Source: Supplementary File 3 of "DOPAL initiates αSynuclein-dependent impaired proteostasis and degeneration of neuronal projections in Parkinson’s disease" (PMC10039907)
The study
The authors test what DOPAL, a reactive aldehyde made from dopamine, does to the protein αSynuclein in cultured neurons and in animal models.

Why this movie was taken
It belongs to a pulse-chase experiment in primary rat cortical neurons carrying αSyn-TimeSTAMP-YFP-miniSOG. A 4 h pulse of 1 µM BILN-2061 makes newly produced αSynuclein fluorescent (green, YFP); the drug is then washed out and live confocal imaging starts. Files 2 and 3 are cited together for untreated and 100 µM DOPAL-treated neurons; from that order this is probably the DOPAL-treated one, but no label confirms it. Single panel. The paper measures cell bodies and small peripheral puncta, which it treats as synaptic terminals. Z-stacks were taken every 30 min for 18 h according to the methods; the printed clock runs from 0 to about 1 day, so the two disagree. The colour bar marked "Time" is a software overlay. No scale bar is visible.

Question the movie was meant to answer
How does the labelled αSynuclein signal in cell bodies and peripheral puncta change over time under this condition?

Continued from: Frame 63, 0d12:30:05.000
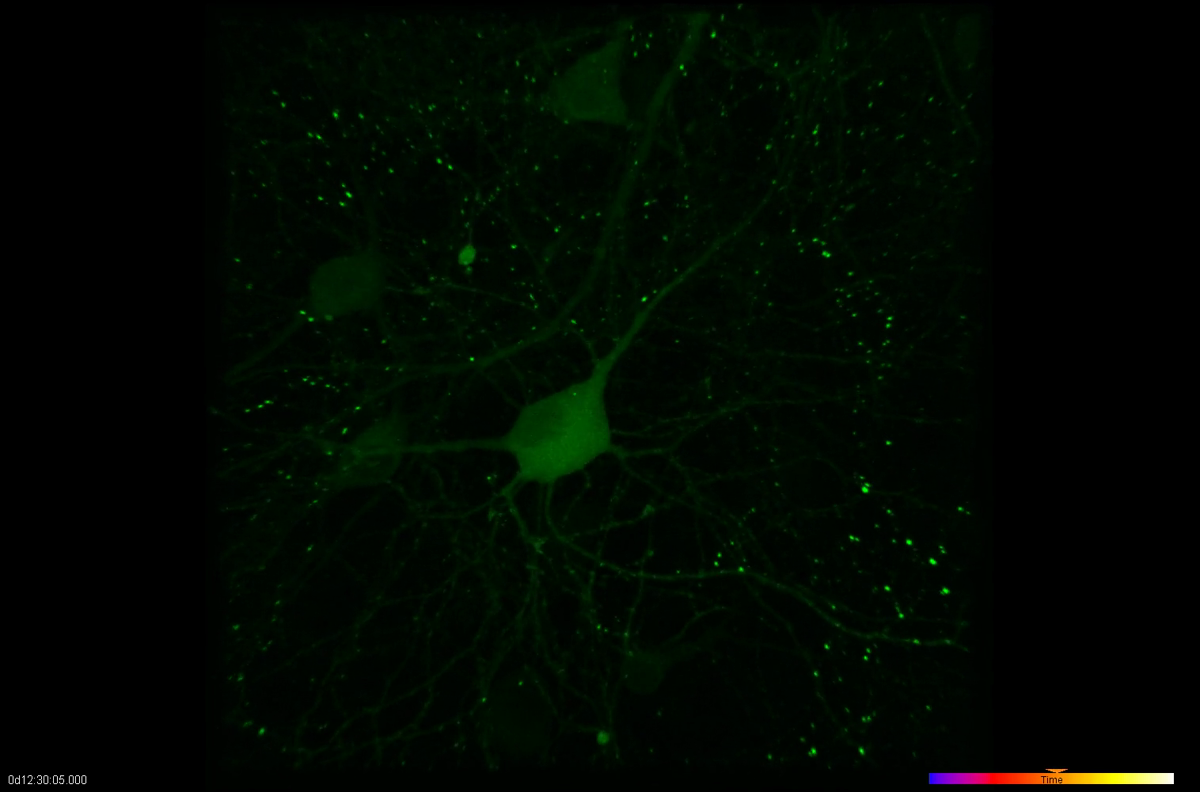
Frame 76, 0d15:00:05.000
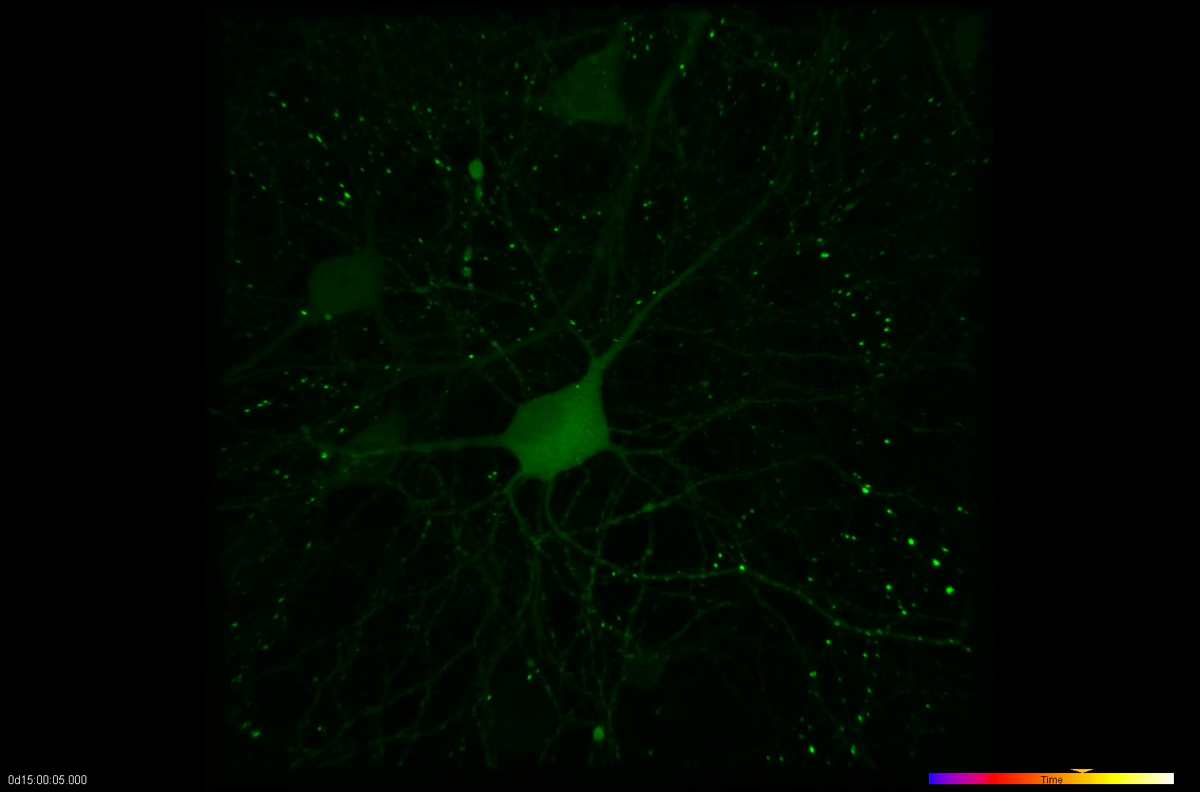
The labelled αSynuclein signal creeps up in the main cell body and holds in the puncta, while one neurite moves its local store. The stalled swelling narrows by 13.5 h as labelled material stretches into the strand above it. By 14 h a separate bead lies farther along, and by 15 h a rounded body has re-formed about one soma width away, leaving small beads behind. It retreats along the line on which it arrived, to beyond its position at 6 h. Mobile, probably soluble αSynuclein carried with flowing axoplasm would fit, either in a travelling swelling or in a retracting tip that sheds remnants. The stall was therefore not permanent, and a rigid aggregate is unlikely.

The strongly expressing soma brightens by about a tenth and its nucleus becomes harder to see. Fine neurites sharpen while the left-hand soma fades, so a further focal shift could explain part of this; fresh fluorescent copies could explain the rest. Puncta along the lower right-hand neurites mostly hold their places, consistent with bouton retention, though one of a pair farther up weakens. The rounded body near the bottom persists, and the main processes stay intact.

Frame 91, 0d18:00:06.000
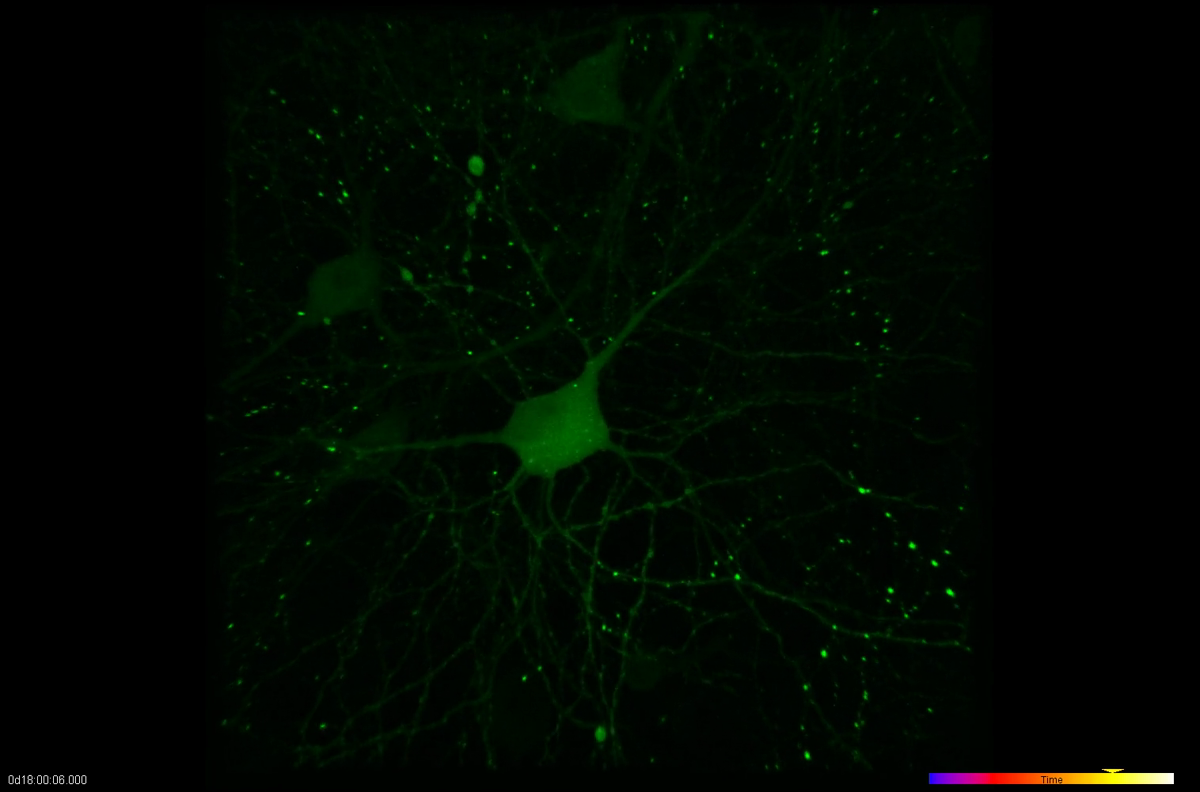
The labelled αSynuclein signal in the main neuron stops rising: the soma peaks at about 16.5 h, near four fifths of its starting brightness, and has begun to slip by 18 h. Its nucleus is now almost as bright as the cytoplasm, so either soluble αSynuclein has spread into it or less of the nucleus lies in the imaged volume. The lower fine neurites sharpen further, which supports the second reading. The brightest puncta along the right-hand neurites persist, and one farther down brightens, consistent with retention and local capture at boutons; weaker puncta turn over, with losses and gains about equal.

The rounded body that re-formed by 15 h stays almost in place and enlarges slightly, while the beads behind it rearrange. Its travel has paused, and αSynuclein probably redistributes along the connecting strand. Another soft-edged body emerges beside the upper-left soma by about 17 h and brightens by 18 h. One in the lower neurites grows from a faint spot at 15 h to a peak at 17 h, then by 17.5 h has smeared along its neurite and gone. Such turnover supports recurring swellings or motile tips over stable aggregates; it cannot be attributed to DOPAL from this movie.

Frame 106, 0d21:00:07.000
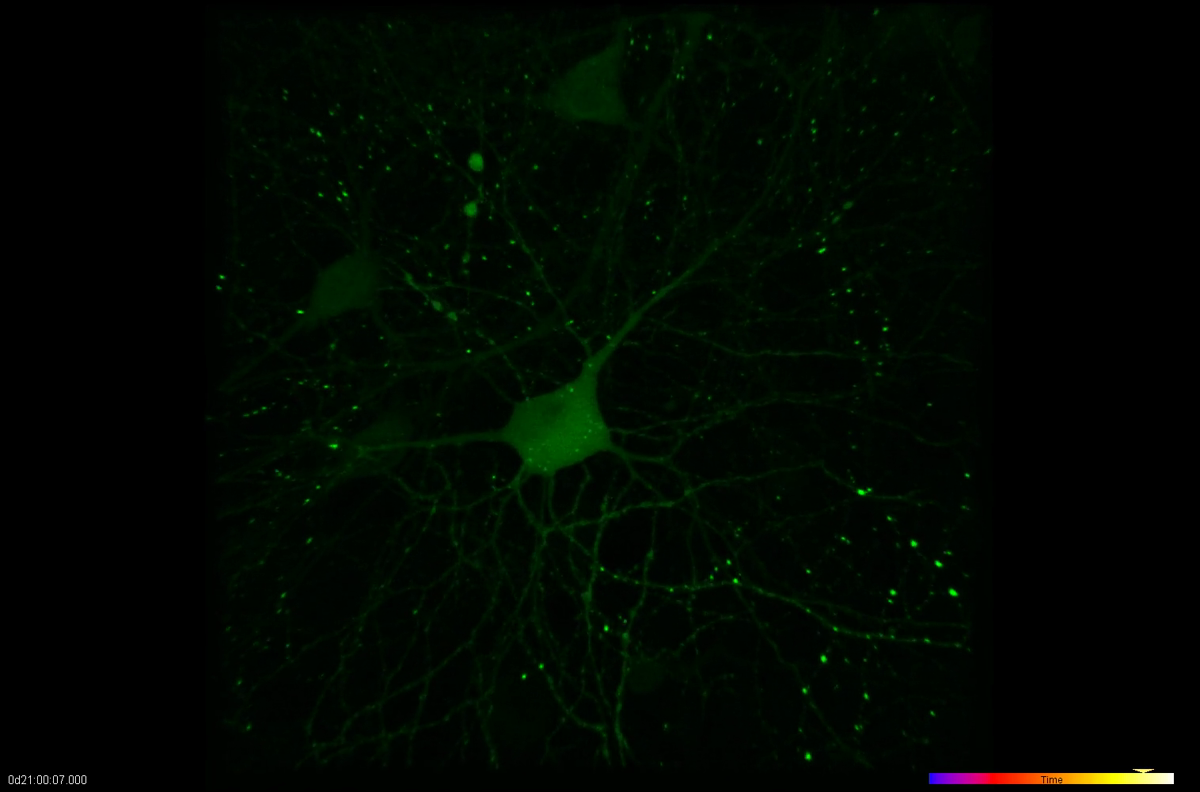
The neurites keep reshaping their local stores of αSynuclein while the main cell body resumes a slow loss, dimming by about a tenth. Beside the upper-left soma, the soft-edged body holds until about 19 h, then shrinks by 19.5 h as small swellings appear along the same strand toward the bright soma, where they remain at 21 h. Soluble αSynuclein flowing along the axon, as a swelling divides or travels, would explain this order. Beneath the rounded body higher up, which stays in place, the rearranging beads give way to one compact second body at 21 h, just as the upper body shrinks by about a sixth, so label probably merges as well as splits.

The rounded body near the bottom neurites, present for hours, shrinks by 18.5 h and is gone by 19 h, while the neurite joined to it carries new beads. That argues against a permanent deposit and suggests its αSynuclein drained into the process, though a move out of focus is possible.

The bright puncta along the lower right-hand neurites keep their places and most of their signal, so terminal-like retention continues. The main processes remain intact.

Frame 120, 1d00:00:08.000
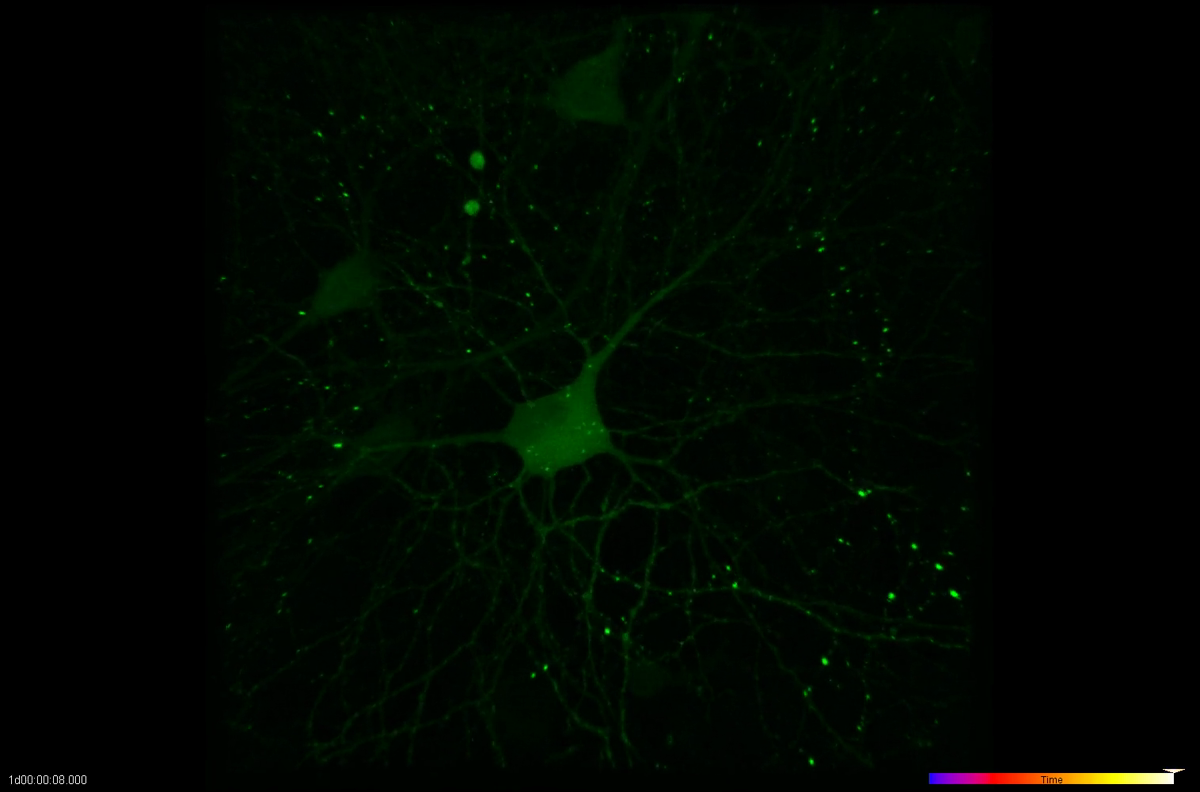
The neurites sort their remaining αSynuclein into fewer, rounder stores while the cell body and, more strongly, the puncta lose label. The small swellings beside the upper-left soma flatten between about 21.5 and 22.5 h and are nearly gone by 24 h, as expected if soluble αSynuclein spreads back along the axon. Higher up, the two rounded bodies stay put; the lower becomes rounder, and the labelled strand joining them fades. Label may have drained into these swellings, or they may be pinching off as an axon fragments locally; the frames cannot decide.

The bright soma dims by about another tenth, to two thirds of its starting signal. Its nucleus stands out a little again, so the earlier loss of contrast was probably at least partly focal. The puncta fall by about a quarter across the field, mostly after 22 h, although lower neurites stay sharp; a few of the brightest lower right-hand ones persist. Retention is therefore strong at a few sites and partial at most, and over the day the soma has lost label, partly regained it and lost it again. Main processes remain intact, and one treated-looking field cannot by itself show a DOPAL effect.

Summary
Cortical neurons make αSynuclein in the soma and send it down axons, where it exchanges between axoplasm and synaptic vesicles. The YFP cohort made during the drug pulse already fills somata, dendrites and terminal-like puncta at 0 h. Puncta increase by about a tenth by 1.5 h. The strongly expressing soma then loses label until 6 h, when it holds about 60% of its starting brightness, stays level to about 10 h, climbs back to about 80% by 16.5 h and falls to two thirds by 24 h. Summed punctate signal falls to about three quarters by 6 h, holds near four fifths until 20 h, and ends near half. Individual sites turn over more: about four in ten of those bright at 1.5 h still carry signal at 24 h, while a few very bright lower right-hand ones hold nearly full brightness for most of the day. Export, degradation, bleaching and focal drift could all contribute to the losses. One neurite gathers label into a swelling by 7.5–9.5 h, moves it back along its own path by 15 h, and shows two rounded bodies at 24 h. The main neuron's soma and large processes stay intact.

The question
Labelled αSynuclein falls in the main cell body for 6 h and then partly returns; peripheral puncta rise slightly, then decline less than the soma at first and more at the end. There is no sustained build-up at terminals to match the somatic loss. The other somata differ: the top one is flat after 3 h, while the left and bottom ones fade steadily, with drifting focus. The movie answers the question partly. In the companion File 2, by the same order probably the untreated one, the three main somata fall much further, to about a quarter or less of their start by 9–11 h, and then also partly brighten, while its puncta rise by about a fifth before declining. Weaker somatic clearance here would fit a DOPAL effect on export or turnover, but it rests on one strongly labelled cell against three, with no confirmed treatment and no bleaching control.

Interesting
First, the somatic signal rebounds in both movies, which a clean chase or bleaching cannot produce. New fluorescent copies escaping the protease, label returning from neurites, or a shift of the imaged volume could do it; here fine neurites sharpen and the nucleus loses contrast meanwhile, so focus surely contributes. My confidence in the rebound is high, in its cause low. Repeating the chase with a translation blocker and a constant red volume marker would separate these.

Second, labelled swellings form, travel, reverse and split, ending as two rounded bodies. They could be motile axonal swellings, retracting tips or local axon fragmentation. I am confident that they are dynamic, but unsure of their identity. Faster imaging with a membrane dye and tubulin marker, with and without DOPAL, would test this.

Third, neighbouring puncta differ in persistence. In mouse cortex, αSynuclein in ordinary terminals recovers by about three quarters within minutes of bleaching, but in the brightest terminals by only about a fifth (PMC2868057); the long-lasting bright puncta here may be such low-mobility sites, or aggregates. My confidence is moderate. Photobleaching recovery of single puncta, followed by synapsin and aggregate staining, would tell. Specks over the bright soma, absent from about 9.5 to 14.5 h and later back, could be organelles or boutons moving through focus.

